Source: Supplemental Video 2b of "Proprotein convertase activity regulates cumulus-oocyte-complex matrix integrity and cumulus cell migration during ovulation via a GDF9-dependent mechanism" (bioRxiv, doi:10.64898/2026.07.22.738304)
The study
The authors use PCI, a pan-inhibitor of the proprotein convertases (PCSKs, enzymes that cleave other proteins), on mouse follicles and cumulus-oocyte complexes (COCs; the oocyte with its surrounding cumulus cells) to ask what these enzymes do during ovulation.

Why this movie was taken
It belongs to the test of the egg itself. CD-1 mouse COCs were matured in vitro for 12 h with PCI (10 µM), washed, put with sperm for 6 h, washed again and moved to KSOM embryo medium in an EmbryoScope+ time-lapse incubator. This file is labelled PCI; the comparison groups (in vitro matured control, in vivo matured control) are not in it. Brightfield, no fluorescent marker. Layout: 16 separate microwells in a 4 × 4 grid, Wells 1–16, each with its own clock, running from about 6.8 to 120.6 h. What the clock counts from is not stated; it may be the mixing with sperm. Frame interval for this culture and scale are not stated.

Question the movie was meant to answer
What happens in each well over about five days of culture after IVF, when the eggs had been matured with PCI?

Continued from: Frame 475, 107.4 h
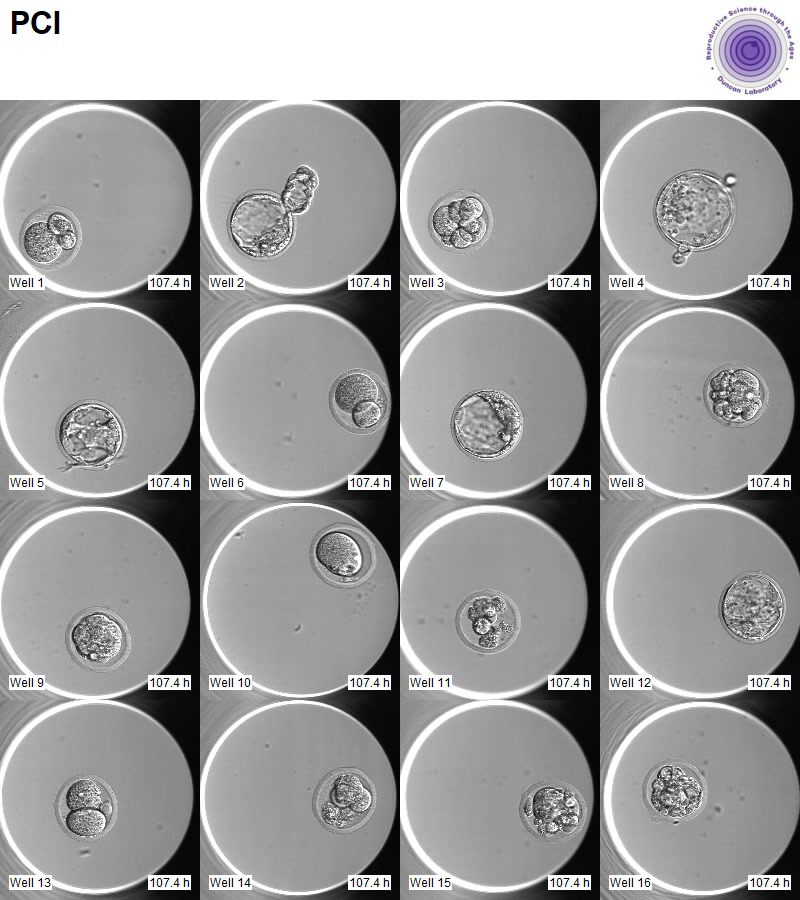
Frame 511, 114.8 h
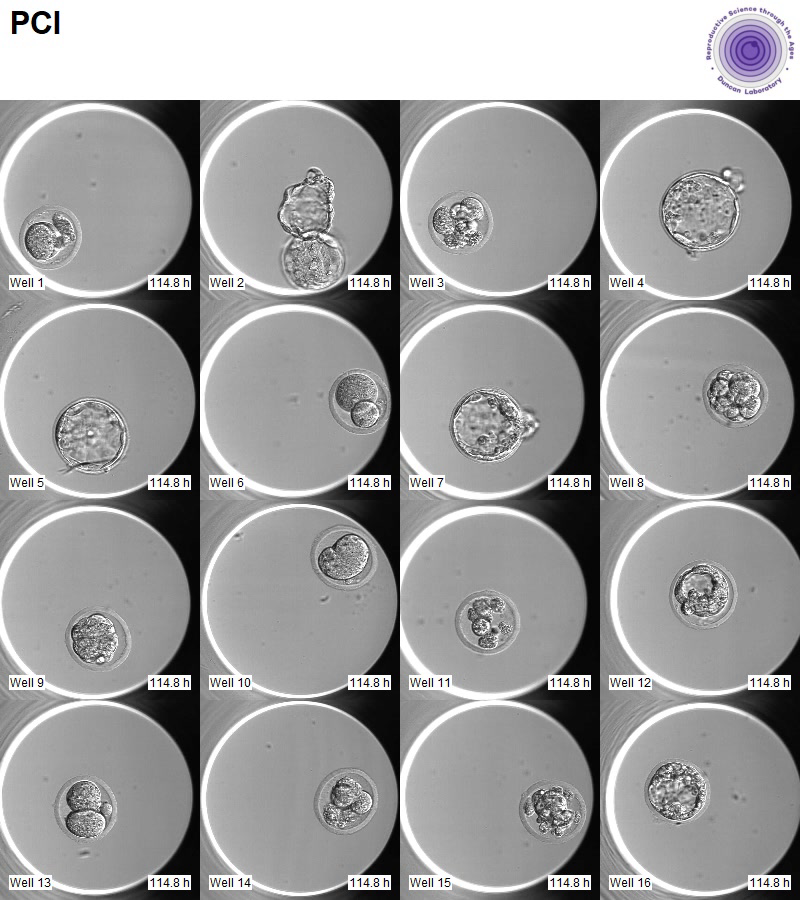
Hatching has begun in a second embryo and advanced in the first, as pumped fluid drives trophectoderm through openings in the zona. Well 2's column inflates into a cavity-bearing lobe that by 114.8 h rivals the part still inside, leaving the pinched figure-eight known from other mouse work (PMC5383253). Fluid and cells are probably both passing outward, but the narrow opening may still trap it. Well 7 shows a small bump by about 112.4 h and a cellular lobe by 113.6 h, emerging beside its presumed inner cell mass and then partly drawing back. Well 4's lower outgrowth swells near 111 h, then mostly withdraws or turns from view as its zona recoils, so it is not steady hatching.

Well 16 refills from about 113 h to a clear cavity by 114.8 h, showing its epithelium had resealed after collapse. Well 12 recoils once at about 109.6 h and then collapses sharply at 114.2 h, pulling far from its zona and keeping a small cavity. Well 5 expands against a thin zona.

Well 3 is now degenerating in part, its lower cells turning to granular debris from about 111 h. Well 10 folds again without cleaving, and Well 9 shows no definite blastocoel. Wells 8, 14 and 15 remain uncompacted, with Well 15 surrounded by fragments, while Wells 6, 11 and 13 make no progress.

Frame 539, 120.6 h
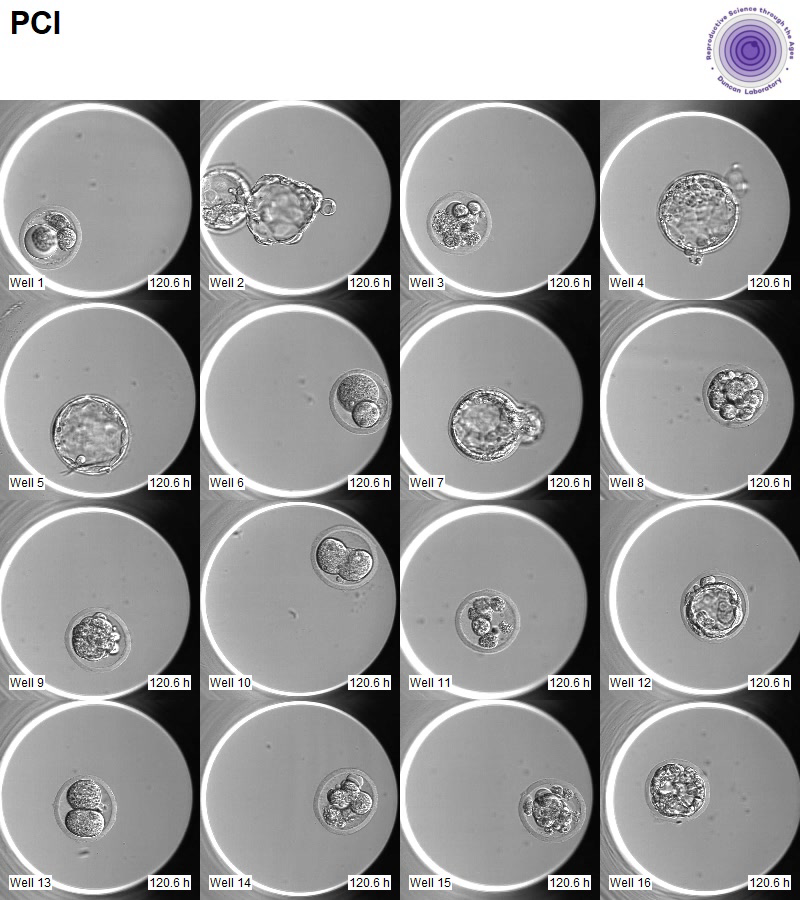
Six of the 16 eggs (Wells 2, 4, 5, 7, 12 and 16) have formed blastocysts, and two are clearly hatching, but neither is free of its zona. Well 7's outgrowth inflates to a large necked lobe by about 119.5 h, then shrinks at once, as expected if fluid shuttles through the neck while trophectoderm contracts. Well 2 rolls, showing its expanded outer lobe still joined to the part inside.

Well 12 refills from about 115 h until it stretches its zona more than before, near 119.6 h, so its epithelium had resealed. By the next frame it has collapsed again, leaving a wide gap beneath the zona, a small bleb and a reduced cavity. Well 16 expands until 115.8 h, then collapses abruptly at 116 h into coarse cells with a small remaining cavity, a second collapse or early deterioration. Wells 4 and 5 stay expanded.

In Well 1 a clear swelling balloons out at 115.8 h while the granular cytoplasm clumps, then fluctuates; this is probably a failing blastomere taking in fluid. Well 3's remaining cells shrink and fragment. Well 9 bulges small cells without a blastocoel, and Well 10's deeper cleft may reopen as before. The rest remain uncompacted or stalled.

PCI-matured eggs can therefore support blastocyst formation, but only controls can show whether this frequency is reduced.

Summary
A mouse egg develops by dividing its stored cytoplasm, switching on its own genome, sealing its outer cells into an epithelium and pumping in fluid. All 16 eggs began as single cells at 6.8 h. Thirteen cleaved between about 17.3 and 21.4 h and Well 6 at 27 h. Wells 2, 4, 7, 12 and 16 made a second cleavage at 41–43 h and Well 5 at 45.4 h; slower embryos followed from 47.7 to about 65 h, so most probably activated their genomes. The leaders compacted from about 60–68 h, and blastocoels appeared from about 83 h. As trophectoderm filled these cavities, zonae stretched and thinned. Well 2 herniated from about 99 h and Well 7 from about 113 h, but neither was free by 120.6 h. Well 16 collapsed at 103.7 h, refilled and collapsed again at 116 h; Well 12 deflated and refilled repeatedly, ending collapsed. Well 9 stayed a morula. Wells 3, 8, 14 and 15 gained cells without firm, lasting compaction, with cell death in 3 and 14. Well 1 stayed few-celled, Well 11 fragmented, Wells 6 and 13 stalled at two cells, and Well 10 never cleaved.

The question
The movie answers what happens in each well for most wells, and by itself not the effect of PCI, so overall the answer is partial. After PCI maturation, six of 16 eggs (Wells 2, 4, 5, 7, 12 and 16) formed blastocysts, two of which were clearly hatching. Well 9 stopped as a morula, and nine did not reach a stable morula. The 44.1 h frame shows cleavage, 86.4 and 100.4 h show cavities, and 120.6 h shows hatching and the final outcomes. Fertilisation is inferred: nucleolus-like bodies that vanish before cleavage fit pronuclei, but parthenogenesis can mimic both. In the study's companion movies, about six of 16 eggs reached blastocyst in the file that is probably the in vitro matured control (it carries no title), and apparently all 16 in the in vivo matured one. So most of the shortfall seems to come with in vitro maturation, but 16 wells per file are too few to exclude a PCI effect.

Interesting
1. Second-cleavage timing separated the outcomes in this movie. All six embryos dividing by 45.4 h became blastocysts; none of the seven dividing from 47.7 h did (Wells 1, 3, 8, 9, 11, 14 and 15). Slow genome activation or DNA damage could explain this. The gap is only about 2 h, and in the probable in vitro control one embryo dividing near 48.5 h still cavitated, so it is a tendency and not a fixed threshold. Score all groups blind and measure two-cell transcription and γH2AX.

2. Wells 3, 8 and 14 gained cells without compacting. In Well 8 two large cells came to share one outline near 97–99 h, then broke into smaller cells from about 105 h. Adhesion, polarity or cytokinesis may have failed although cycling continued. Lasting effects of PCI on E-cadherin processing are speculative, since other embryos compacted. I am moderately sure these are cells, not fragments; stain nuclei, E-cadherin and PARD6, alongside controls.

3. Well 10's two nucleolus-like bodies vanished at 17.0–17.9 h, when cleaving eggs lost theirs, yet no furrow formed. From about 38.8 h it repeatedly folded, extended lobes and merged them back, ending deeply cleft. It probably entered mitosis and failed cytokinesis, with the cortex still contracting. The reshaping is certain, its cause is not; image DNA and myosin live, and test CDK1 or ROCK inhibitors.

